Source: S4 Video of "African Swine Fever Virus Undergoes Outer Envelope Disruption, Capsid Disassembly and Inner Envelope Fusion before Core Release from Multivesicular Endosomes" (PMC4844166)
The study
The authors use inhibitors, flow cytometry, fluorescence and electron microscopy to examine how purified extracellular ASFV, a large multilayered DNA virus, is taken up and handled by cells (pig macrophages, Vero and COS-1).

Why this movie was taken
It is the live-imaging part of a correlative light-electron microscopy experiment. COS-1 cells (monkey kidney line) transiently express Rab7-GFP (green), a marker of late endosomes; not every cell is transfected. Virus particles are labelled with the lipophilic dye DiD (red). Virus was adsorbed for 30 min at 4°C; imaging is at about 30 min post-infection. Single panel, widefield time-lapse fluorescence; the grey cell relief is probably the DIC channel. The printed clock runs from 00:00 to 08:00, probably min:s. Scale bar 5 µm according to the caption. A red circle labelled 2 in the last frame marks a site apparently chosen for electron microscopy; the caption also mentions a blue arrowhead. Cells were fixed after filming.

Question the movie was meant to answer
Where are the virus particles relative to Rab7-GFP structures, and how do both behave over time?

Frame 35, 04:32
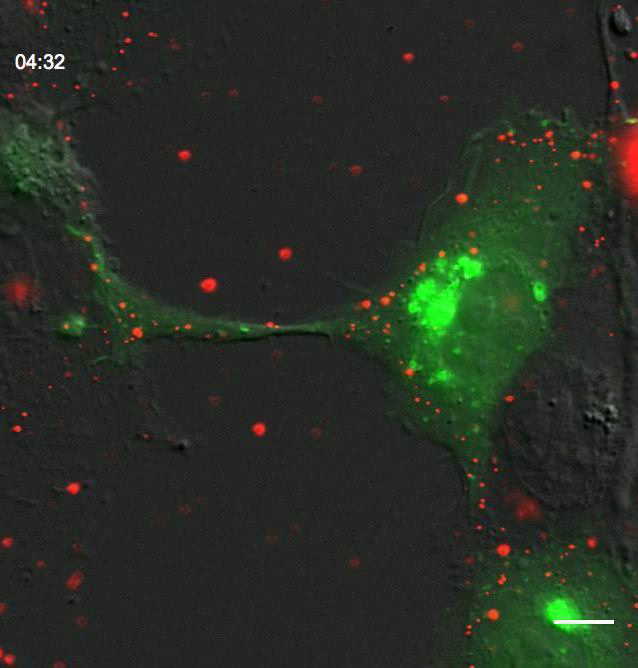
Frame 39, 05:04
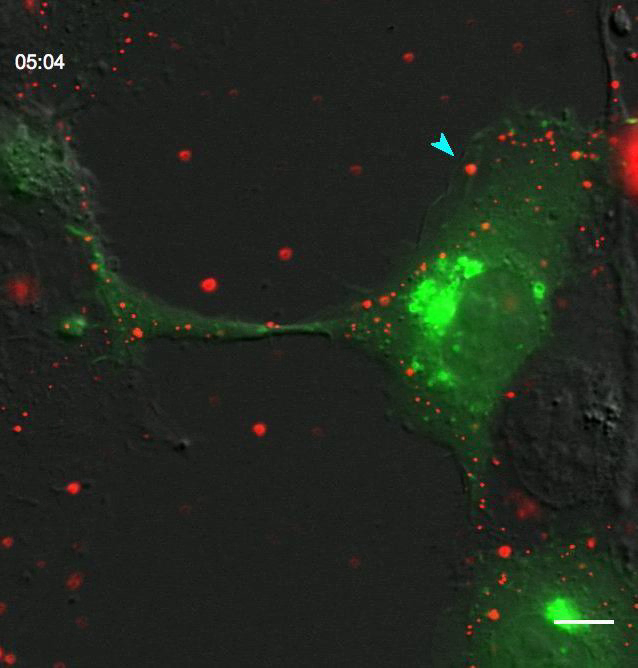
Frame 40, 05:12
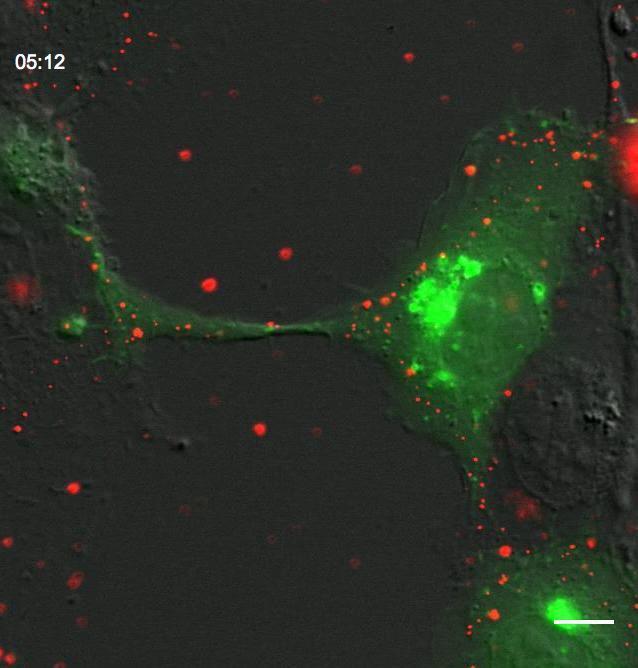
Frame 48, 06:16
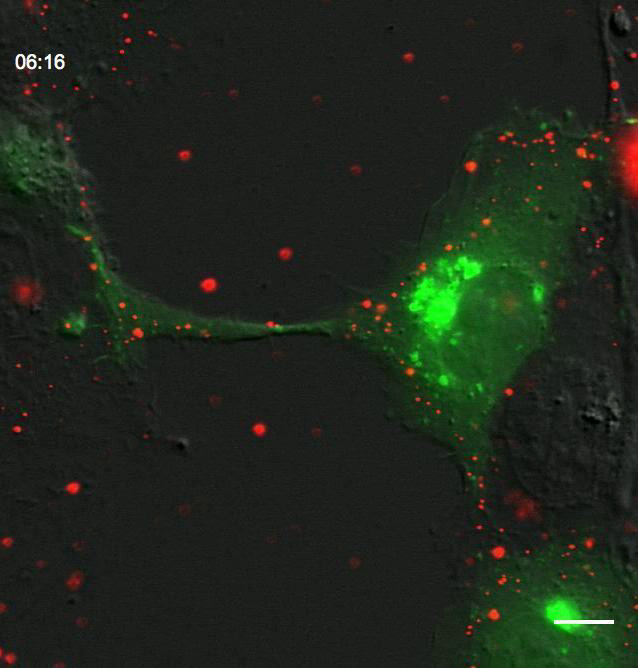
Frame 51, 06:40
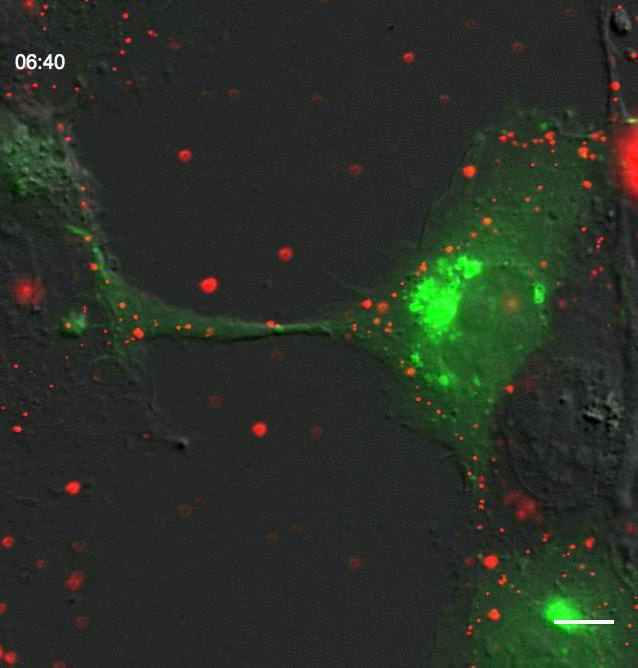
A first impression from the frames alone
Rab7-GFP-associated virus goes to the periphery and stays there. Seen: a compact Rab7-GFP signal is centred on this virus from early frames to 07:20 and travels with it through the 04:40-04:56 run; it then stays near the margin with only small inward steps. It had already drifted slowly outward before the run. Established elsewhere: Rab7 can recruit kinesin through FYCO1. Inference: virus may acquire Rab7 in the periphery, or be carried outward in a Rab7 compartment, without first joining the perinuclear late endosomes.

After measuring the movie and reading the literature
Virus in a late endosome moves outward briefly
One virus-filled, Rab7-coated compartment, of 12 on-cell virus sites measured in this movie, moved about 2.7 micrometres further from the nuclear region within 16 seconds, paused for about a minute and a half, then came roughly halfway back, which looks like ordinary back-and-forth late-endosome movement.

What cannot be tested comes first: nothing here marks motors, microtubules or pH, and the film starts when the particle is already Rab7-positive. Cause and earlier route are therefore open.

The arrowed particle is a large DiD spot between the perinuclear Rab7 cluster and the upper-left cell side. Is its green real? Its excess is positive in 55 of 55 frames, above the substrate 95th percentile in 54 and above the substrate maximum in 49. Clean cytoplasm 3 um away averages 0.4 with a maximum of 14. The excess stays near 30 while the surrounding haze nearly halves. The authors' electron microscopy of circle 2 shows two disrupted-looking virions in one compartment rimmed with gold for Rab7-GFP, the check the first reader asked for. Bleed-through and a surface-bound particle are both unlikely.

The motion is real but the title overstates it. After a net 1.0-um wander with reversals, the particle moved 2.7 um in two 8-s intervals, rested for about 96 s, and returned 1.2 um by 07:20 and perhaps 1.5 um by the last frames. During the run 18 matched neighbours moved at most 0.19 um, although only one was within 6 um. So it went out, paused and came roughly halfway back; it did not stay. The path is partly parallel to the cell side, along a DIC ridge, and its gain towards the margin depends on threshold.

The count is small. This is 1 fast outward run by 1 particle in 1 cell. None of 11 other on-cell virus sites in the movie reaches a median excess of 20, and three are intermediate. In S3, one Rab7-positive virus endosome drifted about 3 um outward over 1:53, another stayed put and a weaker dot moved inward; no fast run was seen.

Late endosomes are known to move both ways, and Rab7 can engage kinesin or dynein. Endocytosed polyomavirus was filmed moving to the periphery as well as inward. I infer microtubule motors; FYCO1 is only one candidate.

'Carried outward in a Rab7 compartment' is supported for this one brief episode. 'Acquired Rab7 in the periphery without joining the perinuclear endosomes' is untested.

The paper shows this particle as moving inside a Rab7 endosome, but S6 Fig, Fig 4, the Fig 10 model and the passages read describe no outward run or return. What remains new is a measured track of one particle: a new case of a known kind, of low interest.

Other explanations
1. Bleed-through, haze or compression (0.03). For: saturated red, compressed colour, 6/55 frames inside the substrate range. Against: substrate and clean-cytoplasm controls, excess steady while haze halves, gold rim in EM.
2. Surface-bound particle on a membrane ridge (0.03). For: track follows a DIC ridge. Against: EM shows it enclosed, though EM is after fixation.
3. Passive carriage by cell or margin movement (0.06). For: margin remodels; only 1 control particle within 6 um. Against: 18 neighbours moved at most 0.19 um while it moved 2.66 um.
4. Lasting, directed dispersal to the periphery (0.03). Against: return of 1.19-1.51 um.
Separate and not a rival to the motion: Rab7 gained in the periphery without joining the perinuclear pool. Cannot tell: already positive in the first usable frame; 0 acquisition events seen. Gain of Rab7 gradually or by merging is known for dengue.

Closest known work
Nearest: PMC4844166 (source; opened): same particle, Rab7 and enclosure shown, movement mentioned; left as new is only the measured run, pause and return of this one particle.
PMC4014599 (opened, passages): polyomavirus along microtubules inward and back to the periphery, live; different virus, tubulin rather than Rab7 marked in that movie.
PMC9845747 (opened, passages): review; late endosomes move both ways and stop-and-go, peripheral ones highly dynamic, Rab7-FYCO1-kinesin and Rab7-RILP-dynein. Same behaviour; no virus in passages read.
PMC2592694 (opened): DiD-dengue with Rab5/Rab7 live, gradual Rab7 gain or merging; no outward run in text read.
PMC4065388 (opened, passages): retrovirus with Rab5/Rab7 live; perinuclear transport stressed.
PMC3486801 (opened, passages): ASFV-Rab7 in fixed cells, movement towards the nucleus discussed.
PMC5748609 (opened, passages): review citing this assay; no direction.
PMC6331085 (opened, passages): Coxiella vacuole, Rab7-FYCO1-kinesin; different cargo.

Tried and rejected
First tracker lost the particle in frames 38-40; its mean values are discarded. First virus-free cytoplasm control (SD 11, tail to 88) included bright Rab7 structures; replaced by a cleaner one. Automatic linking of all dots (40 cell tracks, median radial change -0.04 um) shows no general outward flow, but its individual large steps are unreliable in crowded areas. S3 tracks D, E and F unstable or lost, not counted; S3 track B moved inward by about 1.5 um. Haze-margin distance is threshold-dependent. Excess rose weakly with time (Spearman 0.33, p=0.013): not read as Rab7 gain, because the before/after medians are equal and haze fell. GFP loss in frames 57-60 is a focus change.

